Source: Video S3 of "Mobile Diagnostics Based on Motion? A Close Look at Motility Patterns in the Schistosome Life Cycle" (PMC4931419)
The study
The authors use microscope and mobile-phone video with computer vision to ask whether the way a parasite moves could help identify it. They examine several life stages of the blood fluke Schistosoma mansoni, plus two harmless model organisms.

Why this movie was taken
It records the cercaria, the larval stage that emerges from infected snails and infects the mammalian host. It has an anterior body (the head or frontal part) and a bifurcated tail. The animal is in water, untreated and unstained; the grey image is transmitted light (the methods describe phase contrast for these recordings), with no fluorescent marker. It is a single panel, digitized from VHS tape. Original magnification 100×; no scale bar. The paper gives the recording rate as 15.63 frames per second. The printed TIME CODE (hours:minutes:seconds:tape frames) runs from 0:02:47:12 to 0:02:58:16, about 11 s; it and the white triangle are overlays. The dark object at the right in the first frame is not identified in the paper.

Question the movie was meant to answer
How do the body and the tail of a cercaria move in water, and how much of that movement can this recording capture?

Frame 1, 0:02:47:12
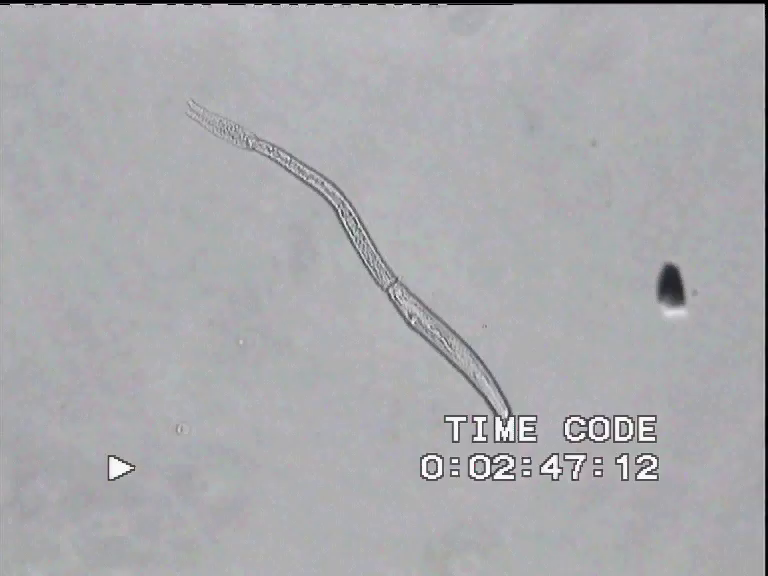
The cercaria is a non-feeding, short-lived larva built as two motor units joined at a narrow neck. The body carries the suckers, penetration glands and nervous system that the future adult worm needs, while the tail is a disposable motor that is shed at skin entry. From other work, the tail's fast, striated-like longitudinal muscle bends it from side to side, and its fork (the furcae) pushes on the water. Cercariae alternate bursts of mostly tail-first swimming with passive sinking, running on stored glycogen. The body's slower circular and longitudinal muscles lengthen, shorten and bend it, which serves for crawling and penetration. The movie tests how these two units move in water and whether video can keep up with the faster one.

Here the larva is intact, with its tail still attached at the constriction. The body is drawn out long and slender and curves gently toward its tapered front end, so its circular muscle is probably contracted. The tail stem holds a shallow S, as expected of a bending wave partway along it. The body outline is crisp, but the furcae, lying close together, are smeared into doubled lines, so the tail end was probably moving within a single video frame. One frame cannot show beat rate or swimming direction.

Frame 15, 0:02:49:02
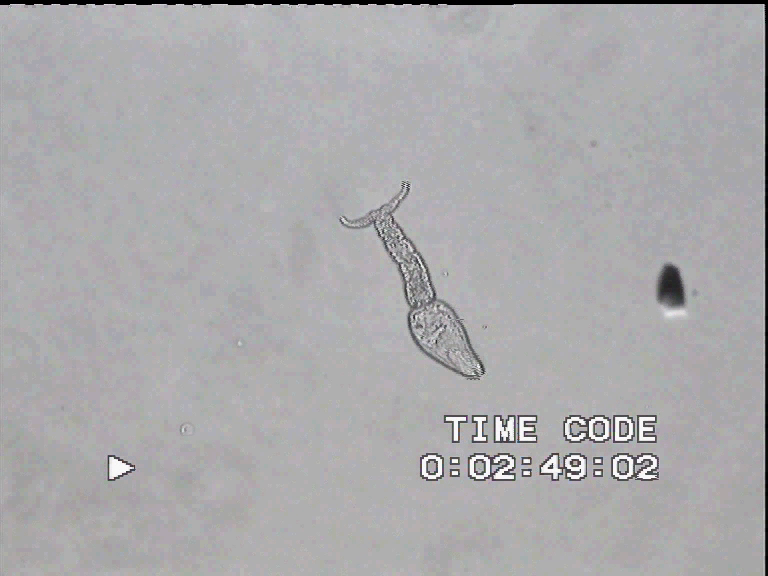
The larva switches from tail beating to a shortened, nearly still posture in under two seconds. At first the whole tail stem appears in two or more crossing positions within one video frame. That supports the earlier reading of fast bending, but this recording undersamples it, so beat rate cannot be read.

The furcae, held together at 47:17, open to roughly a right angle by 47:24 and stay spread while the stem still bends at 48:05, so the fork changes posture within a beating bout. The body meanwhile shortens to roughly half its length and becomes pear-shaped, as longitudinal muscle would do against relaxing circular muscle; its front tip retracts toward a nearly stationary neck. A ring that briefly shows in it is probably the ventral sucker.

Within about half a second after 48:08, the tail stem also halves in length, thickening and wrinkling, which favours real contraction over simple tilt. The longitudinal muscle that bends the tail when its sides alternate probably now contracts on both sides together, pulling the fork toward the neck with little net travel. Finally the body's front end tapers and re-extends while the tail stays short, so the two units can act independently.

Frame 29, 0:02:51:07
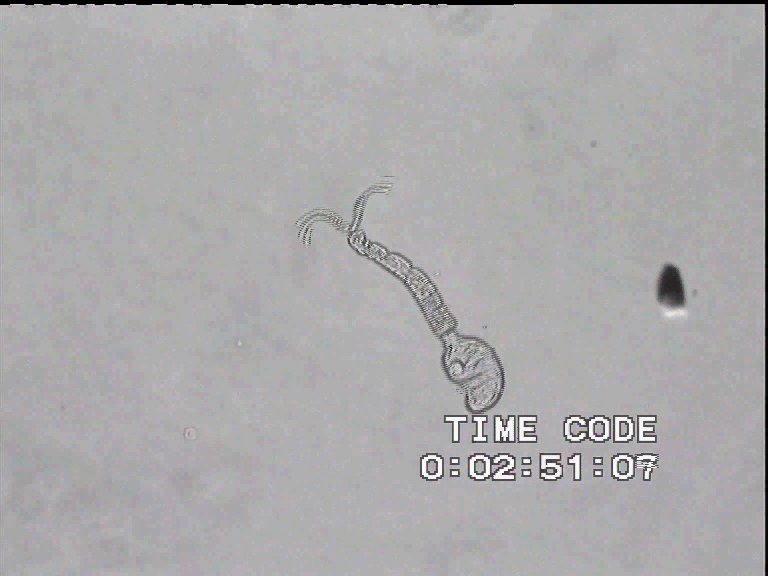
The larva repeats its tail shortening, so the compact tail is a brief, reversible state, and then pulls itself headward. The stem lengthens and blurs into two positions, shortens again within about half a second, then stays short and wrinkled until about 50:12 before re-extending. This supports alternation between side-to-side bending and contraction on both sides together.

Meanwhile the body draws out, becoming at least half again as long, though the time code partly covers its front tip. Circular muscle squeezing the fluid-filled tissues probably drives this. The body then collapses within about half a second and folds to one side. A ring reappears on the concave side; if it is the ventral sucker, as suggested earlier, the fold is a ventral flexion, with longitudinal muscle contracting more strongly there.

This collapse differs from the first: between 50:17 and 51:07 the neck moves headward by most of a shortened body length, while the front tip draws back much less. The rear is thus pulled toward the head, as in an inchworm step, and without sustained tail beating. Temporary grip by the front end could explain it, but attachment is not visible. The furcae now spread and blur again.

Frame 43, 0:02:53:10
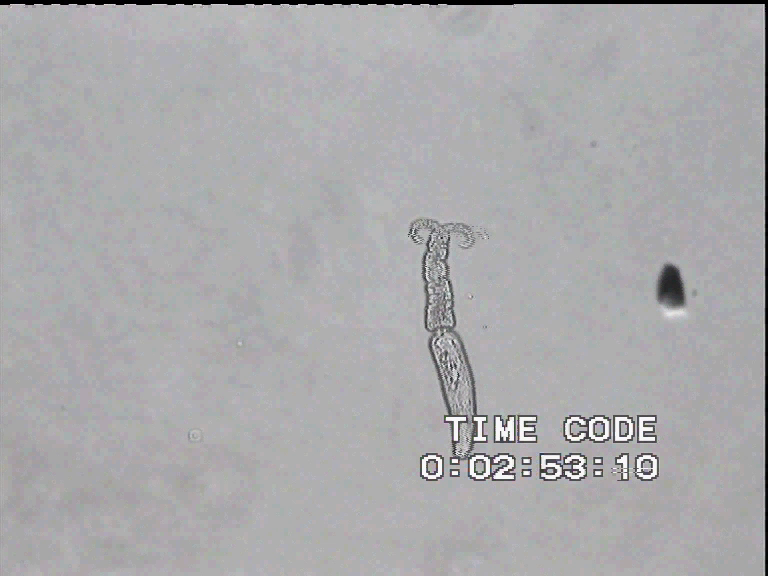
The larva now uses its two motors separately: the tail stem shortens and holds, while the body keeps cycling. By about 51:13 the stem is again thick and wrinkled, and it stays so for nearly two seconds, much longer than in the previous cycle. This supports sustained contraction of longitudinal muscle on both sides, though failure to re-lengthen passively is also possible.

Meanwhile the body uncurls, reaches toward the side opposite its earlier fold, shortens to a plump oval within about a third of a second, then takes roughly twice as long to draw out straight. It narrows as it lengthens, as expected of a near-constant-volume body squeezed by circular muscle. The reversed bend suggests unequal longitudinal contraction can switch sides, unless the larva rolled.

The furcae first splay, then curl back toward the body with blurred tips while the stem length barely changes, so they probably bend with their own muscle. The neck hardly travels: this is posturing, not swimming.

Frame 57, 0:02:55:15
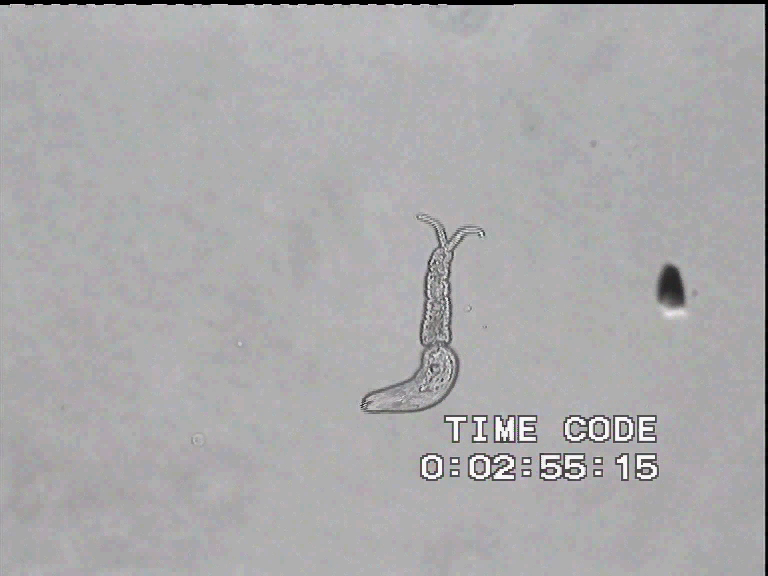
The larva keeps posturing, and its body now cycles faster and redirects its reach. The body collapses from a slender cylinder to a plump oval in under half a second, partly re-extends, shortens again, then bends and draws out almost at right angles to the tail. This final extension takes only about a third of a second, so the slower extension noted earlier is not a fixed rule. Circular squeezing combined with stronger longitudinal contraction on the concave side would both lengthen and steer the front end. The bend lies near a small ring, possibly the ventral sucker.

The tail stem first lengthens and thins, mainly toward the fork, then shortens within half a second and remains wrinkled. This weakens the idea that it had simply failed to re-lengthen, and suggests muscle tone can vary along it.

The furcae stay curled while the stem lengthens and shortens, then open, supporting separate control. The neck shifts little, and no sustained tail beating appears.

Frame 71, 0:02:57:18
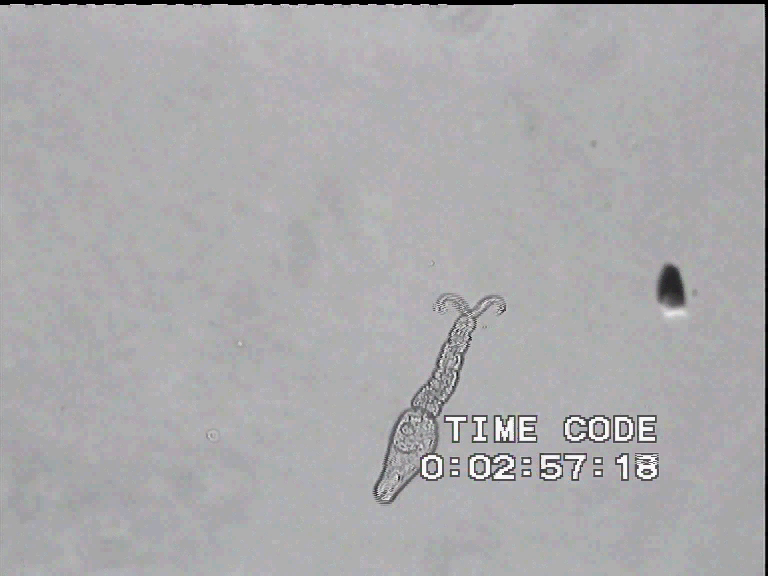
The larva breaks out of posturing into a bout of tail bending about a second long, then returns to the compact state. The body first straightens and reaches forward. The tail stem extends by 56:05, and until about 57:06 it appears in two or more separated positions within single video frames. Its side-to-side muscle is therefore probably alternating again, too fast here to count beats. Unlike in the first bout, the furcae stay mostly together and trail. The body also doubles, probably counter-swinging against the tail.

The body shortens while the tail is still bending, so the two units overlap. By 57:11 both are short: the body is plump with a clear ring, probably the ventral sucker, and the stem is wrinkled. The stem then shortens further as the furcae curl and the body's front end narrows and extends.

As in the earlier step near 51 s, the neck advances by most of a shortened body length, toward the head. Along the body axis the front tip holds its place while the rear is drawn up to it. It also swings sideways by nearly a quarter of an extended body length, which argues against a firm, continuous grip by the oral sucker. Slipping contact is possible, and thrust from the beating tail may contribute. In other work, cercariae 'head-pull', drawn forward by the extended head (PMC9495596).

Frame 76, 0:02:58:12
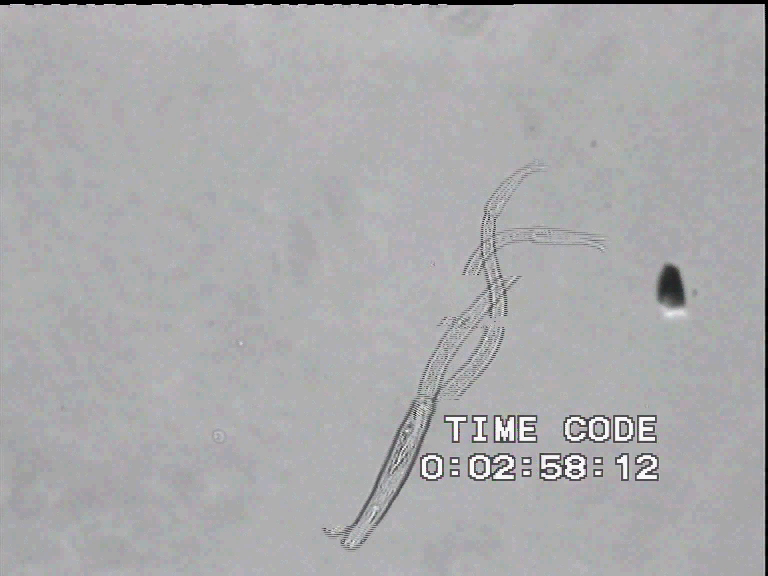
The larva leaves its compact state and starts another burst of tail bending, the third in the movie, with both units now fully drawn out. The body lengthens from the front: its anterior half narrows and reaches first while the rear stays plump. By 58:02 the whole body is a slender cylinder, as circular squeezing spreading backward would produce. The neck keeps its new place, so the front tip now reaches farther ahead than before, as the next reach of a reach-and-pull cycle would.

The tail stem is still wrinkled at 58:02, then thins and lengthens by about half within roughly a tenth of a second, reaching nearly twice its compact length by 58:12. The curled furcae open and trail close together.

From 58:05 the stem shows different bends within single video frames, crossing partway along. Its two sides are probably alternating as a bending wave, still too fast to count. The body's front tip doubles over a smaller distance, consistent with recoil.

The neck barely moves, and slightly tailward, over this brief burst. That weakens the suggestion that tail thrust drove the last headward step, although grip remains unproven.

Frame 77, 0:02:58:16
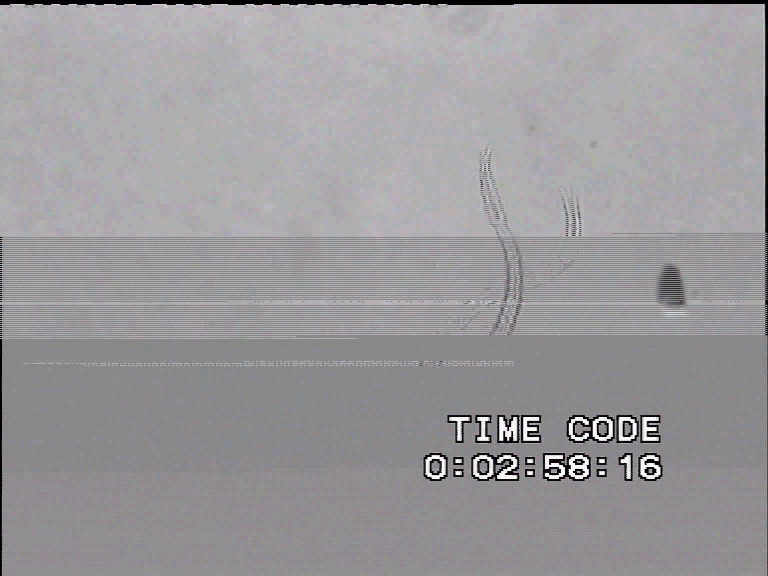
The larva is still in its third burst of tail bending when the recording fails, so the end of this burst is not captured. About 0.15 s on, the tail stem remains long and thin, with no return to the wrinkled, contracted state. One position shows a shallow S, its middle bowed one way and its fork end turned the other. A second tail end, cut off below, lies a little under half an extended body length to the side. Both tail ends have changed place since the previous frame, so longitudinal muscle on the two sides is probably still alternating. The beat rate and the direction of wave travel remain unreadable.

The body and neck are hidden by signal loss, so their absence says nothing about the larva's behaviour, and neither body recoil nor net travel can be judged here.

Over the whole movie, the body's lengthening and shortening, lasting about a third of a second or more, can be followed, whereas tail beating outruns this recording.

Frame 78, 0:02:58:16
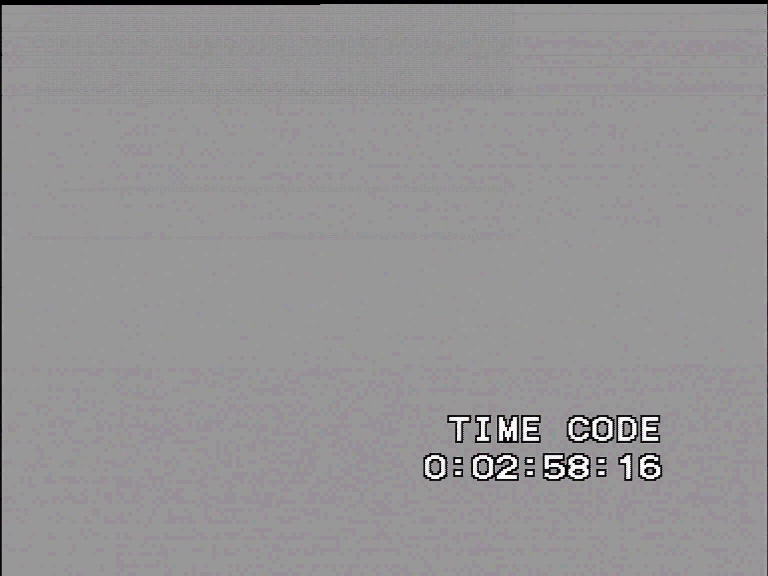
The larva's behaviour can no longer be read: the picture is lost completely, with the clock stopped at 58:16, so the disappearance of the tail does not mean that the animal swam away, sank or stopped beating. The last visible state remains a long, thin tail stem caught mid-bend.

This leaves the third burst open-ended. Both earlier bursts were followed by a return to the shortened, wrinkled stem, but whether the longitudinal muscle on both sides contracted together again here is unknown. Whether this burst moved the larva, and in which direction, also stays unresolved.

What the movie does support is a larva that mostly postures, with body and tail lengthening and shortening partly independently, interrupted by brief bouts of tail bending. Its travel came mainly in two headward steps, near 51 s and 57 s, in which a shortening body drew its rear toward its front end. Sustained swimming was never recorded, so its absence may simply reflect the short, roughly 11 s sample of one animal.

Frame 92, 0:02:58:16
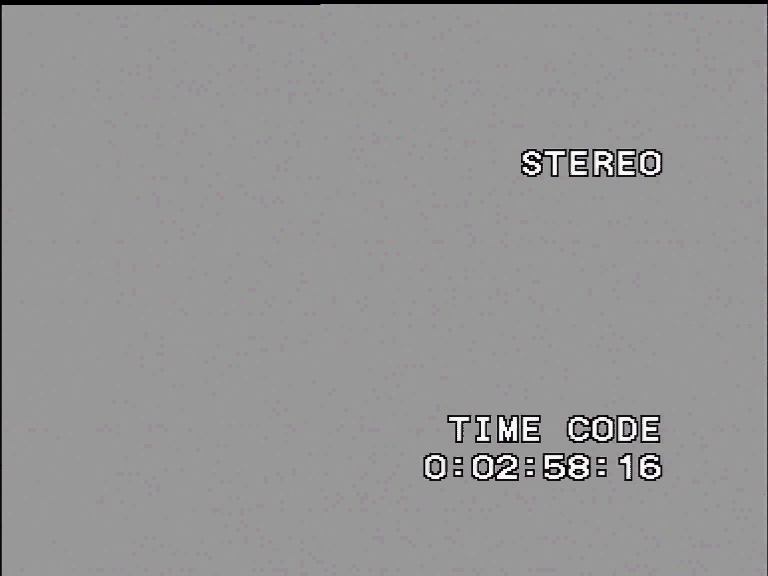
The larva gives no further evidence here: no image of it returns, and the clock stays at 58:16. The blank stretch therefore cannot be counted as rest, sinking or departure, and any measure of how much of its time this animal spends active should stop at the last readable tail posture.

The earlier conclusions stand unchanged. This cercaria's body and tail can lengthen and shorten partly independently, and its tail switches between a compact, wrinkled state and brief bending bursts. How the third burst ended, what beat rate it reached and whether it carried the larva anywhere remain unknown. Answering that would need a longer recording at a frame rate high enough to follow each tail stroke.

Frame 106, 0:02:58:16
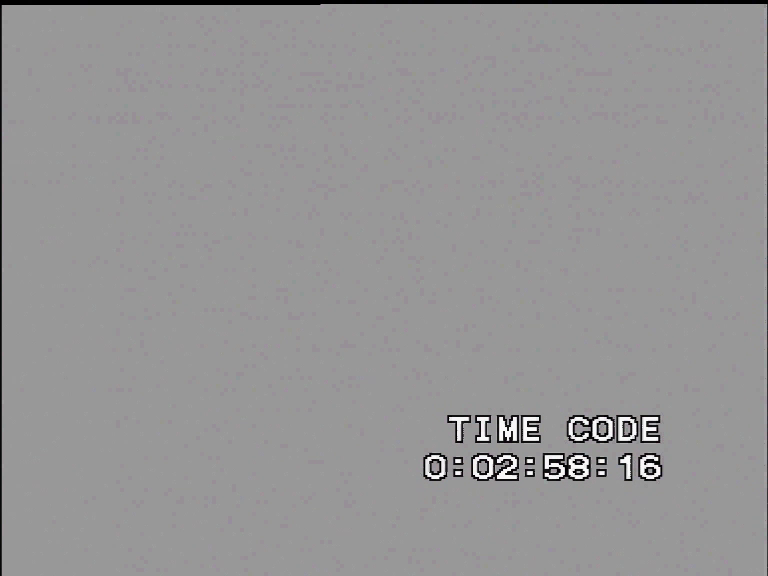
The larva remains unrecorded: the picture stays blank with the clock held at 58:16, so this stretch adds nothing about its muscles, posture or position. The last biological evidence is still the long, thin tail stem caught mid-bend, and nothing here shows whether the tail went on beating, shortened again or came to rest.

For the question behind the movie, the usable record is therefore about 11 s of one cercaria. Within it, the slower body cycles and the tail's shortening can be followed, while the fast side-to-side tail strokes appear only as doubled positions. Any motion analysis should leave out these blank frames, because counting them as stillness would make the animal seem less active than the readable part shows.

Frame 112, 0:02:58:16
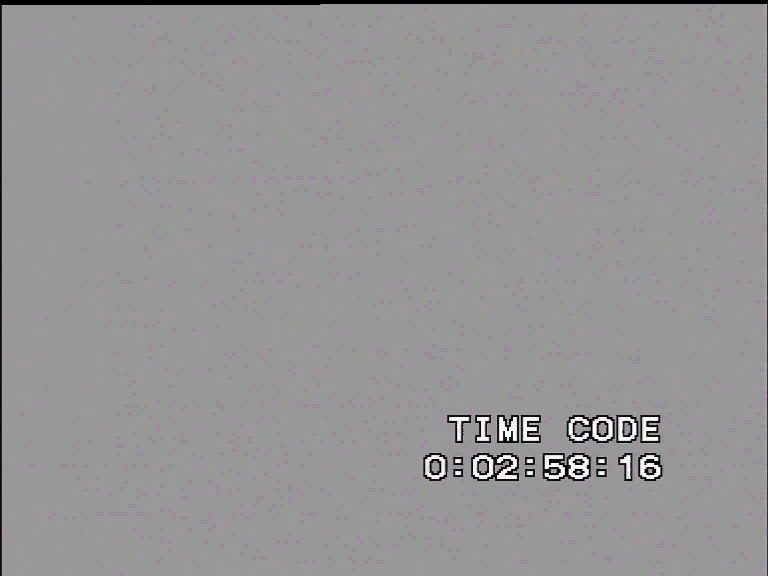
The larva is still not recorded: the picture stays blank and the clock remains at 58:16, so no muscle action, posture or movement can be read from this stretch. Its last visible state is unchanged, a long, thin tail stem caught mid-bend, and how that third burst ended stays unknown.

The earlier reading therefore stands without new support or challenge. In the readable 11 s, this cercaria's body and tail lengthened and shortened partly independently, brief bouts of tail bending interrupted its posturing, and two body collapses drew its rear headward. The separate muscle actions behind this, circular against longitudinal in the body and alternating against two-sided contraction in the tail, remain inferences from shape, because no muscle or nerve activity was labelled.

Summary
A cercaria couples a muscular, fluid-filled body to a disposable forked tail at a narrow neck. At 47:12 both units are drawn out; tail bending follows until about 48:05, and by 49:02 the stem is compact and wrinkled. The stem re-lengthens and shortens again around 49–51 s. Between 50:17 and 51:07 the long body collapses and its rear is drawn headward. The tail then stays short for nearly two seconds while the body keeps cycling between a plump oval and a slender cylinder; near 53:10 a slender body joins a short tail with curled furcae. Around 55 s the body bends almost at right angles to the tail. Tail bending returns from 56:05 to 57:06, the larva is compact by 57:11 with its neck again shifted headward, and a third bout starts at 58:05. The picture fails at 58:16.

Circular muscle probably lengthens the body and longitudinal muscle shortens it, while tail muscle either alternates between sides or contracts on both together. These actions are inferred from shape.

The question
The movie answers this partly. The body lengthens, shortens and bends over about a third of a second or more, slowly enough to follow. The tail has two modes: shortening into a wrinkled stem, which can be followed, and side-to-side bending, which cannot. The frames near 53:10 show the two units in opposite states, while 47:12 and 58:12 show both extended. At 58:12 the fork base lies about a third of an extended body length apart in that frame's two scans; beat rate and wave direction are unreadable. Net travel was headward and under one extended body length in 11 s, made mainly in two steps, so sustained swimming was not tested. Blank frames after 58:16 say nothing about behaviour.

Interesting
1. The tail repeatedly shortens to about half its length and wrinkles, and both completed bending bouts end this way. Longitudinal muscle on both sides may contract together, perhaps as a braking or resting state or a step related to tail shedding. The shortening is clear; its cause and function are uncertain. High-speed imaging with labelled muscle, or with drugs that block muscle or nerve signalling, could test this.

2. Fork posture differs between bending bouts. In the first, the furcae open to about a right angle while the stem still bends; in the later two they mostly trail close together. In other work, S. mansoni swims mostly tail first but sometimes body first (PMC2632657), so fork posture may set thrust or direction. The difference is clear, but the first bout brought no clear tail-first travel, so its effect is a guess; flow could merely push the fork open or closed. Tracking fork angle and water flow in free swimmers would separate these.

3. Twice, near 51 s and 57 s, the neck moved headward by most of a shortened body length as the body collapsed, with the front tip moving much less along the axis. Other collapses simply retracted the tip. The first step came without sustained tail beating, so the body can probably pull the larva along. In other work, cercariae near mammalian skin "head-pull", drawn forward by the extended head (PMC9495596). The oral sucker may have gripped glass, but attachment was not visible and in the second step the tip swung sideways, so confidence in grip is low. Side-view imaging, or comparing non-stick surfaces and larvae held away from surfaces, would test it.

